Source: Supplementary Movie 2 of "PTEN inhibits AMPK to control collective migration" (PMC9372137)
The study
The authors lower the amount of the tumour suppressor PTEN in primary rat astrocytes (glial cells) with siRNA, scratch the confluent monolayer with a blunt needle, and film the cells as they migrate into the gap. They test whether AMPK, a kinase that regulates cell metabolism, has a part in how PTEN affects this collective migration.

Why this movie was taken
It compares single and combined knockdowns in the wound-healing assay. There are four panels: siCTL (control siRNA against luciferase, top left), siAMPKalpha (siRNA against AMPKα1, top right), siPTEN (siPTEN#1, bottom left) and siPTENsiAMPK (both siRNAs, bottom right). Imaging is phase contrast with no fluorescent marker; the smooth grey vertical band in each panel is the cell-free wound, with the monolayer on both sides. One image per hour for 21 h; the clock at top right runs from 00:00 to 21:00. Scale bar (bottom left) 100 µm.

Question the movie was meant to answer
Does depleting AMPKα, alone or together with PTEN, change how astrocytes migrate into the wound, compared with control and PTEN-depleted cells?

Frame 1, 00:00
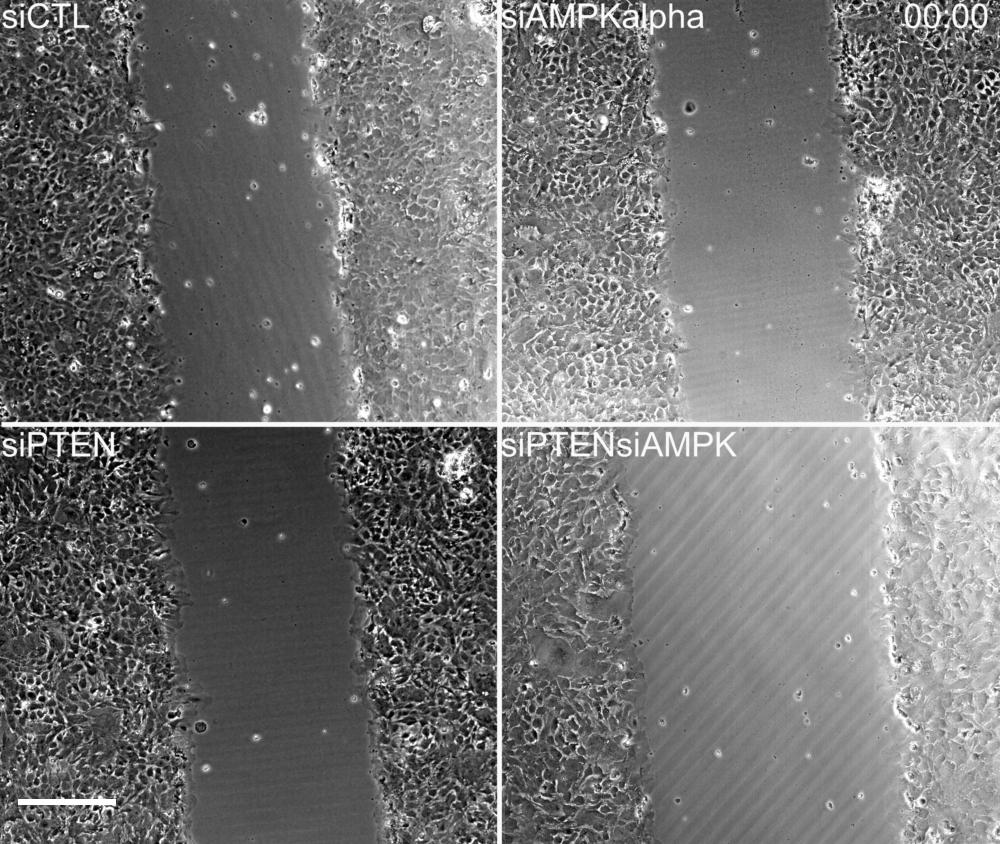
Primary rat astrocytes form a confluent sheet here, and the needle has just cut it, giving the cells on both sides a free edge. In earlier work on scratched astrocytes, integrin engagement at that edge activates Cdc42 and the Par6-aPKC polarity complex. The front cells then orient their microtubules and centrosome toward the gap and extend long protrusions, while N-cadherin junctions hold leaders and followers together. PTEN converts PIP3 back to PIP2, restraining PI3K signalling, and AMPK links energy status to metabolism and, in other cells, to actin regulators. The knockdowns ask whether losing PTEN changes this migration, and whether that change needs AMPKα1.

The sheets have barely responded yet. In all four conditions the cells are densely packed and the wound is essentially empty, apart from scattered round bodies, probably cells or fragments detached by the needle. Bright, clumped material along parts of the margins is probably damaged or retracted cells. Only short, thin processes project from some edge cells, so directed elongation has hardly begun. The double-knockdown wound starts roughly 1.4 times wider than the others, so distance advanced by each front will be a fairer comparison than time to closure.

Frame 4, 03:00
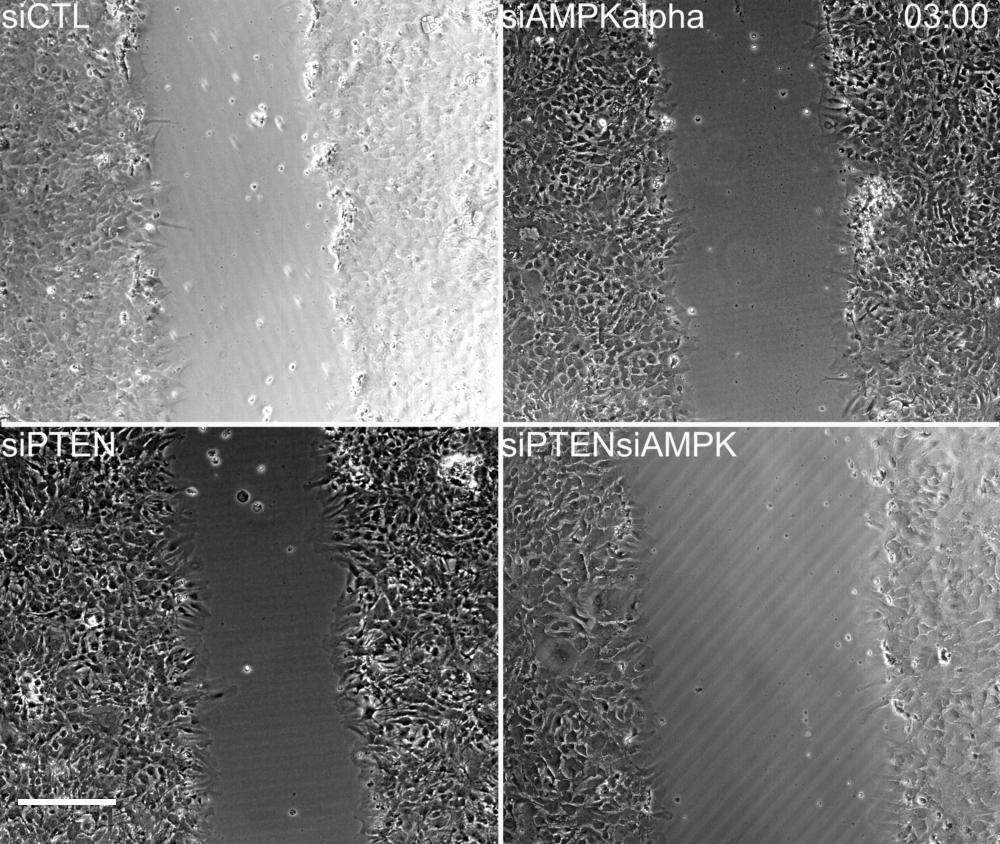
The edge astrocytes are now polarising into the gap, and the PTEN-depleted sheet is the furthest along. Its two fronts have each advanced roughly 15-25 µm as broad rows of tapered protrusions, with a thin lamella spread ahead of them in places. Several rows behind the edge are also stretched toward the wound, so followers seem to be recruited as well as leaders. With less PTEN, PIP3 probably persists longer at the front, favouring Rac-driven actin assembly, though no signalling is visible here.

Control cells mostly extend isolated thin processes, which lengthen hour by hour while the cell bodies barely move: protrusion is preceding translocation. Fading contrast in that panel may hide thin lamellae on its brighter side. AMPKα1-depleted cells also protrude and their fronts advance modestly. The double-knockdown edges send out many short processes but gain less ground than siPTEN. This hints that the early PTEN-loss advantage needs AMPKα1, but three hours in one field cannot establish it.

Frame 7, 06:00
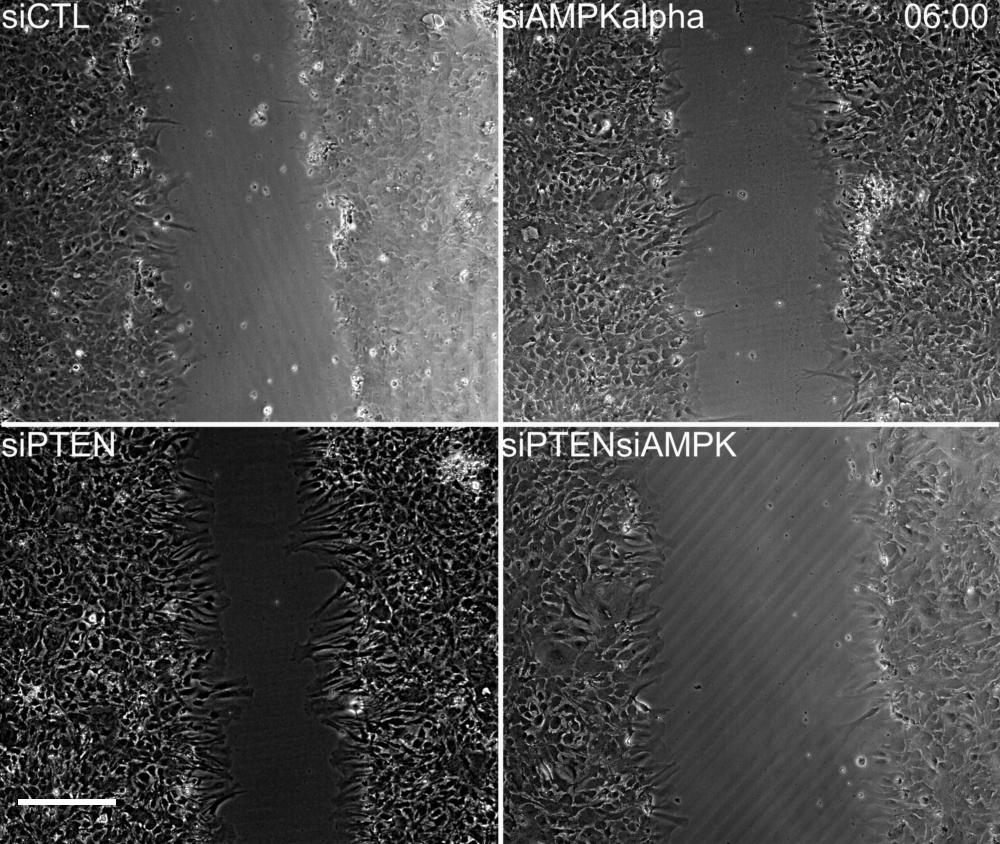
The PTEN-depleted sheet is turning its head start into sustained collective advance. Its edge astrocytes have become long, tapered and closely aligned, often grouped into bundles with thin lamellae spread between them, and elongated cells behind them keep the front continuous with the monolayer. Its gap has narrowed by roughly 40-50 µm in three hours, about 7-8 µm per hour per front. Persistent PI3K-driven protrusion could explain this, but so could altered junctions or adhesion turnover.

Control cells now elongate as small groups on their more visible edge, yet that front gains only about 10 µm, and its longest process has nearly stalled since 05:00. AMPKα1-depleted cells clearly still polarise: some send processes some 40-50 µm into the gap, while the front as a whole advances modestly. The double-knockdown fronts also move in, by roughly 10-20 µm each, with shorter, less crowded protrusions than siPTEN. AMPKα1 loss therefore does not block protrusion, and the blunted PTEN effect persists, at least in this field.

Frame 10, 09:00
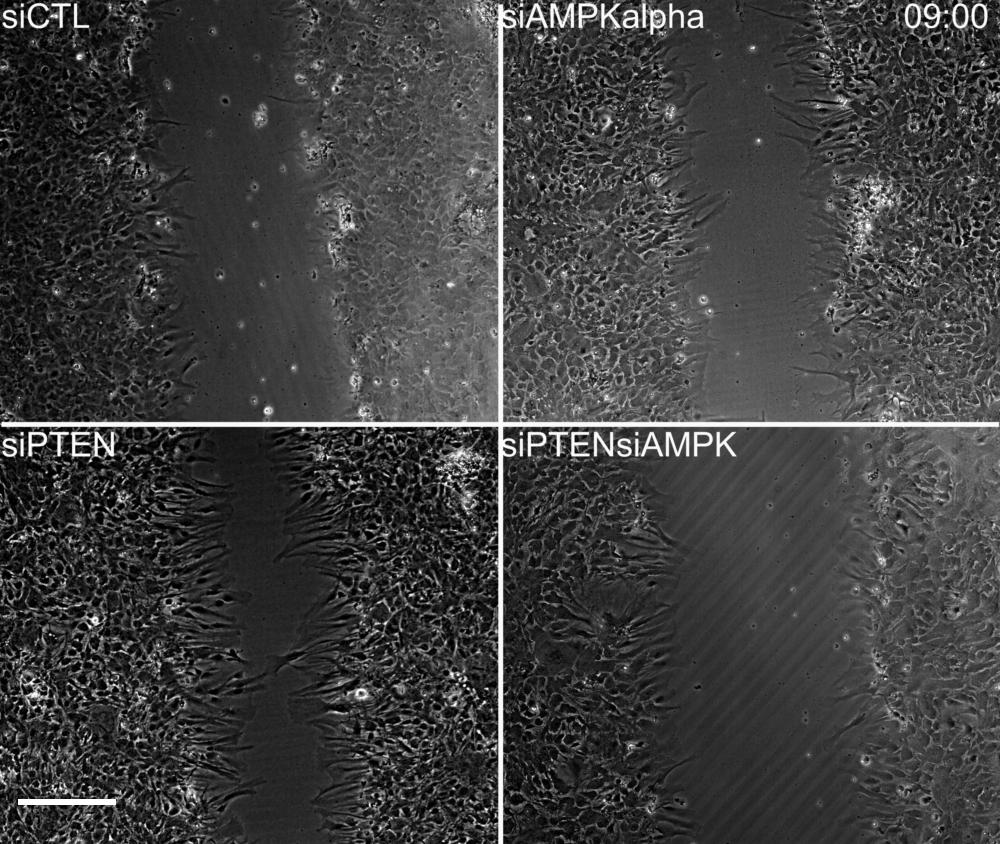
The PTEN-depleted fronts are now close enough for opposing leaders to meet. Midway along the wound, one slender cell has stretched far ahead of its sheet; at 08:00 its tip still faces open substrate, but by 09:00 it lies within about 10 µm of a process reaching from the other side, though an adhesive contact cannot be resolved. Elsewhere the gap narrows by about 20-25 µm, roughly 4 µm per hour per front and about half the earlier rate. Cell bodies now follow the processes forward, and several rows remain elongated, so translocation is catching up with protrusion.

Control cells mainly remodel protrusions: one front process broadens and forks, while the gap narrows by less than 10 µm. AMPKα1-depleted cells are more active, with one front extending grouped processes and gaining about 15-25 µm in places. Double-knockdown cells also align several rows deep on one side, and each front gains about 10-12 µm, which now matches the slowed siPTEN fronts. The double knockdown stays behind in total distance, so its deficit looks largest in the first six hours, as if AMPKα1 supports the early burst of advance more than steady movement later.

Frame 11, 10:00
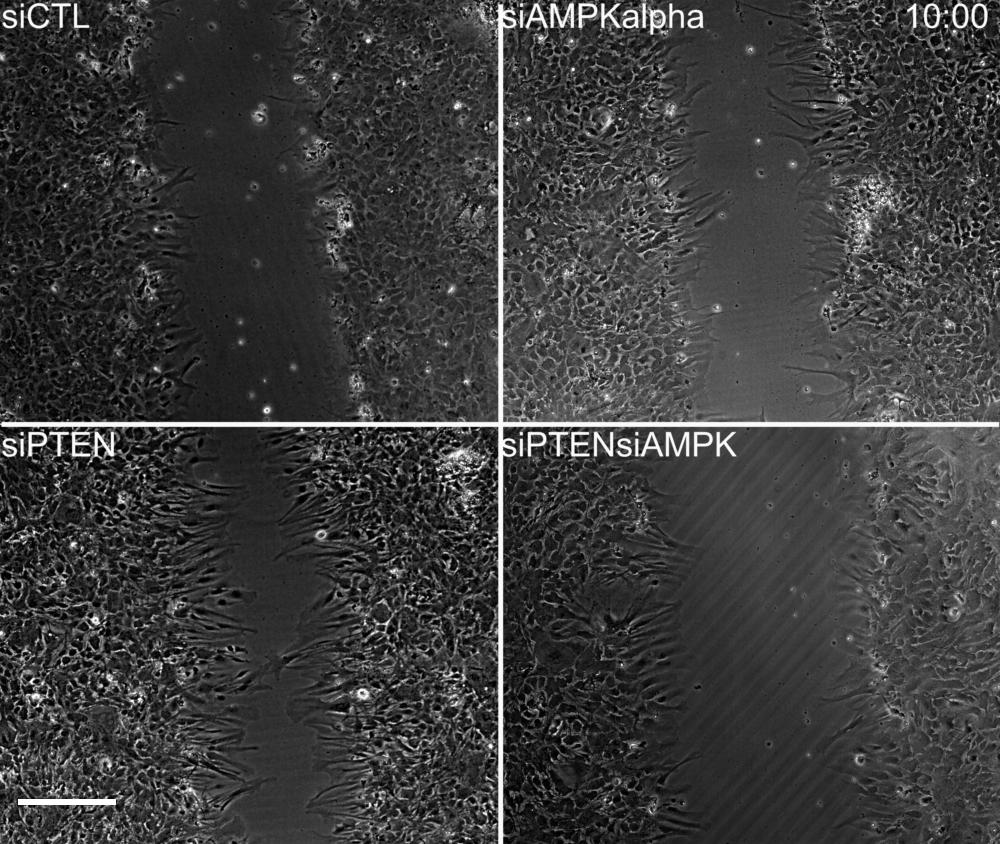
The PTEN-depleted leader that had stretched across the wound is changing shape where it meets the opposing processes. Its slender front has spread into a broader, several-pointed fan instead of pushing straight on. This fits a cell redistributing protrusion after contact, perhaps with new N-cadherin adhesion, but simple spreading on free substrate would look similar. Neighbouring siPTEN processes lengthen slightly, and both fronts stay aligned several rows deep. A newly rounded, bright cell by one front could be entering mitosis or detaching.

Control cells barely advance. With contrast restored on the previously hazy side, that sheet is still mostly cobblestone, with only a few thin processes at its edge, so the haze was probably not hiding a broad moving front. AMPKα1-depleted leaders keep extending, one by roughly 10 µm, while double-knockdown edges gain only a few micrometres at scattered tips. One hour adds little to the comparison: AMPKα1-depleted cells still protrude, and the double knockdown still lags siPTEN.

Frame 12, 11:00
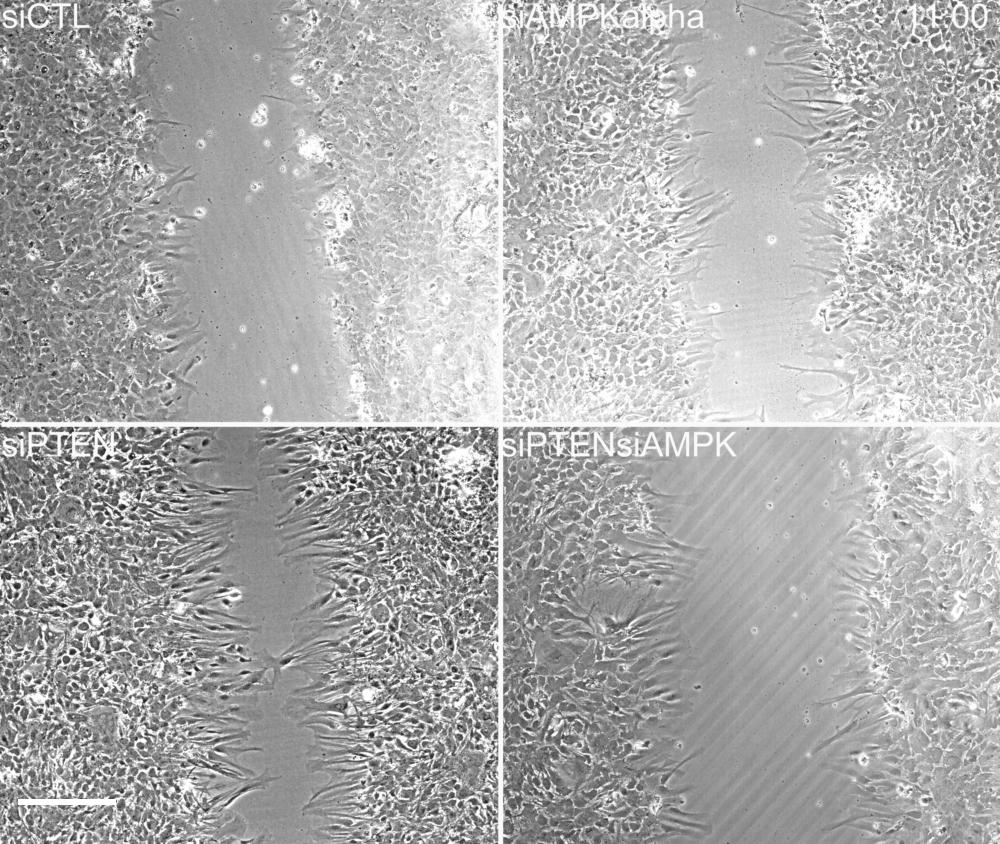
The opposing PTEN-depleted fronts now look bridged midway along the wound. The leader that had fanned out is turning its lamella sideways: its arms run up and down along the gap instead of across it, and processes from the other sheet reach them. Because it redirects along the free strip and does not push on, contact now looks likelier than simple free spreading, as in contact inhibition of locomotion, though no junction can be resolved. Elsewhere, siPTEN tips gain roughly 5-10 µm. The rounded cell noted beside one front is gone, without clear daughters, so division, detachment and respreading all remain possible; another bright, rounded cell has appeared at the opposite front.

Control margins move only a few micrometres, and the forked process persists without clear advance. AMPKα1-depleted leaders lengthen by about 5-10 µm. Double-knockdown processes gain some 10-20 µm at a few tips, while the front averaged along its length moves about 4 µm on each side, in line with its pace since the start. Those cells therefore elongate in bursts on top of a slow, steady advance. The field-wide brightening is illumination or contrast, not a cell response.

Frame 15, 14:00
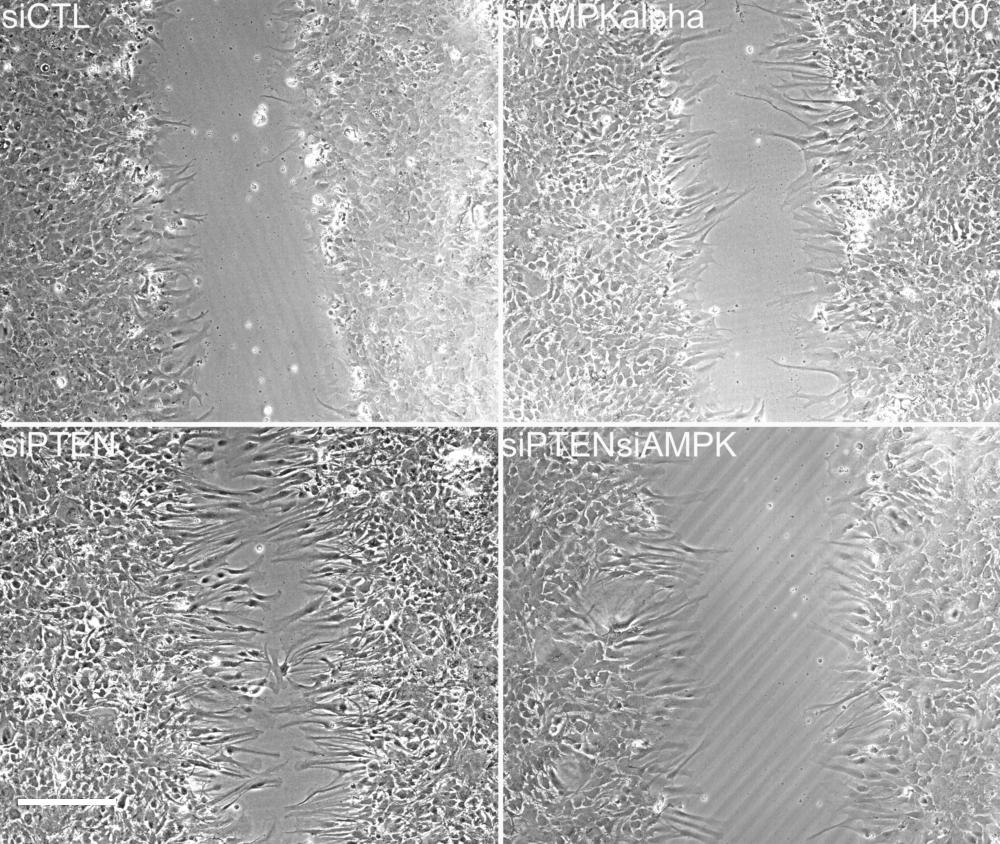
The PTEN-depleted sheets are starting to close the wound. Front tips gain roughly 20-40 µm in places, and processes from opposite sides now meet or interdigitate near the top and around the midpoint, breaking the gap into pockets. Aligned cells behind them stay continuous with the sheet and bring their bodies into the gap. The bridging cell's body has moved less than 10 µm since 11:00 while its arms lie along the wound and its neighbours converge on it, which favours contact that holds or redirects it, possibly through N-cadherin. The front cell that was bright and round at 11:00 flattened again by 12:00 with no extra cell body beside it, so brief rounding here need not mean division.

AMPKα1-depleted leaders lengthen by about 25-30 µm at two points, but the front between them lags. Thin concave edges span some leaders, probably lamellae under tension. Double-knockdown tips gain about 15-25 µm on one side and less on the other, and the whole gap narrows by some 20 µm, against nearly 30 µm in siPTEN and about 15 µm in siAMPKalpha. That sheet is slow rather than stalled, and its opposing fronts remain well apart in the wider wound. Control cells add a few thin processes, and their gap narrows by roughly 10 µm.

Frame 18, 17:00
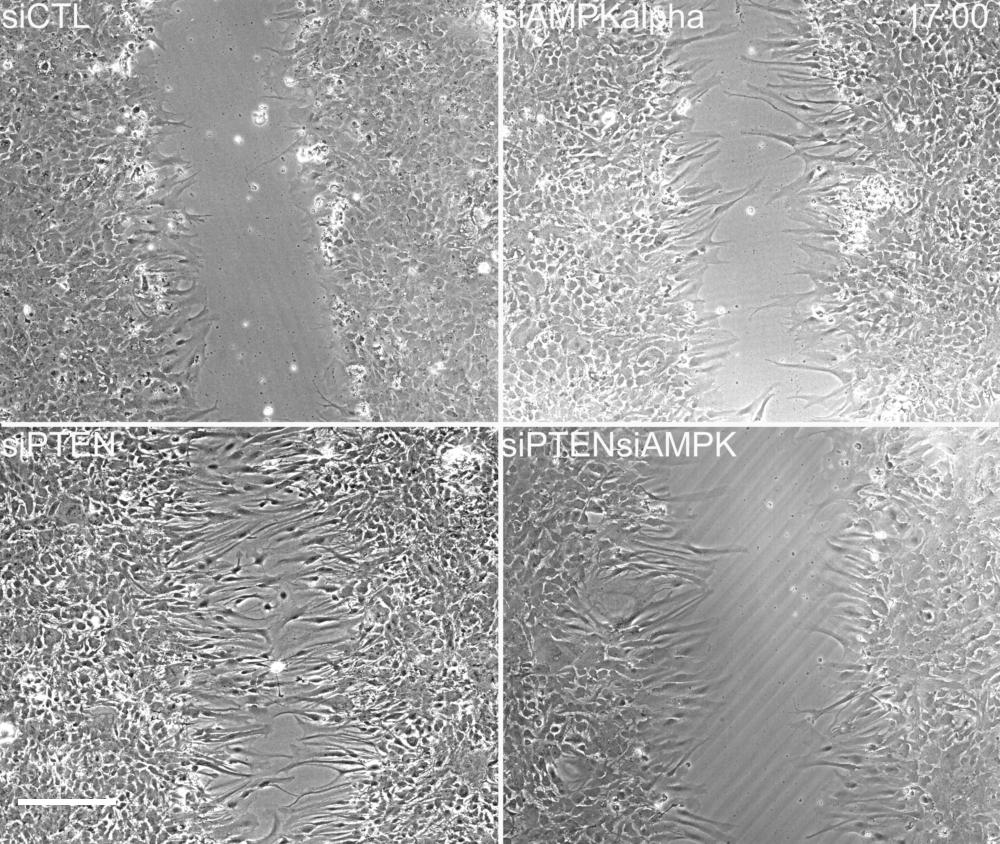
The PTEN-depleted sheets are now merging across most of the wound. Opposing astrocytes interdigitate through the upper and middle gap, and cell bodies lie in the former cell-free zone, so translocation has followed protrusion. Only a few lamella-rimmed pockets remain open lower down. The bridging cell stretched along the wound through 16:00, then became bright and round by 17:00 with thin strands still attached, probably retraction fibres. That fits mitotic rounding, but detachment or death could look similar.

AMPKα1-depleted leaders lengthen by about 10-25 µm, with the fronts between them lagging, so their gap narrows by only about 5 µm and stays continuous. Double-knockdown leaders gain roughly 10-20 µm at a few tips, one branching as it extends, and their gap narrows by about 15 µm, faster than in the single AMPKα1 knockdown. Control cells still only remodel protrusions and lamellae. The double-knockdown sheets have together covered about 115 µm since wounding, against some 160 µm in siPTEN, so they lag even allowing for the wider wound. AMPKα1 loss therefore reduces the PTEN-loss advance but leaves much of it in place, within the limits of one field per condition.

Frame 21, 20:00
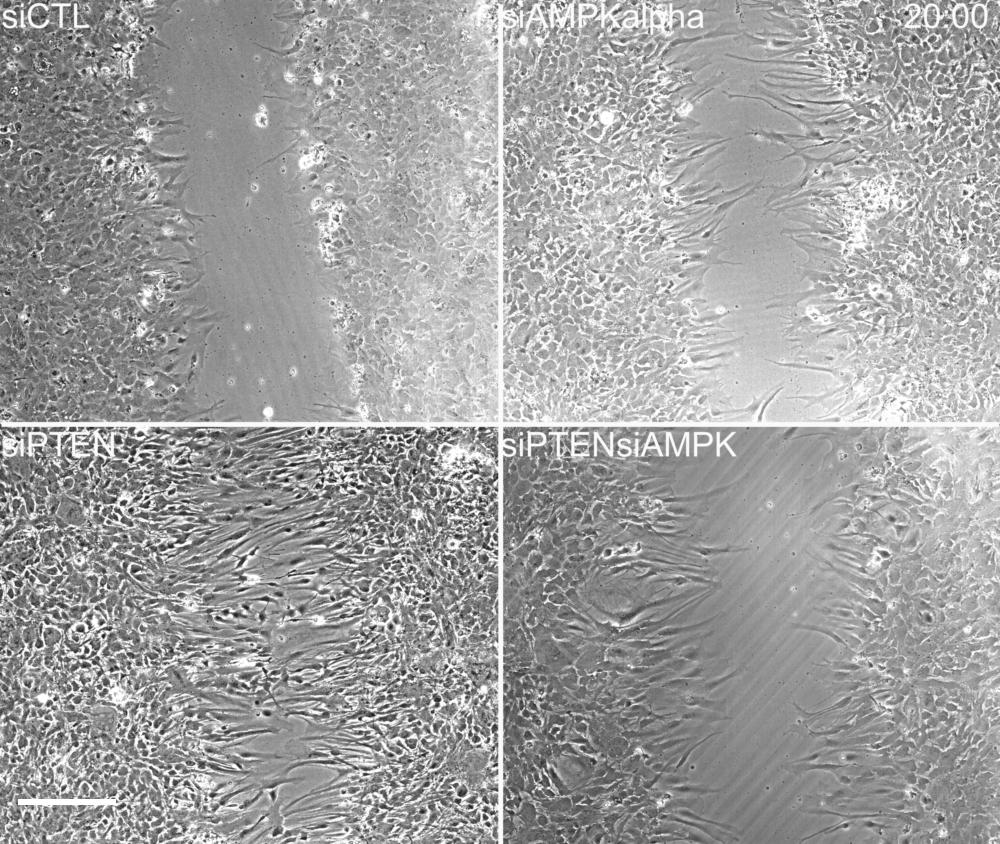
The PTEN-depleted sheets are moving from bridging to filling. Aligned cell bodies now pack most of the former gap, and the lower lamella-rimmed pockets have shrunk but not vanished. Opposing cells seem to slide between one another rather than stopping at a line of first contact, which would require junctions to be remodelled, though one image an hour does not let each cell be followed and division could add to the packing. The bright, rounded bridging cell lost that shape by 18:00. Two short cells then lie at its site, one still holding the strand it left and stretching along it by 20:00. That fits division followed by respreading and makes detachment less likely, but neighbours are too crowded to prove parentage. Several other bright cells appear there by 20:00.

In the AMPKα1-depleted wound, leaders from opposite sides converge and may touch in the upper half, while the gap stays open below. The double-knockdown fronts gain about 10 µm or less at most tips, enough to narrow their gap by some 15 µm, and remain apart; control margins barely move. AMPKα1 loss alone thus leaves cells advancing further than control here, arguing against a general motility block. The double-knockdown deficit looks more specific to the PTEN-depleted state, though this is one field each.

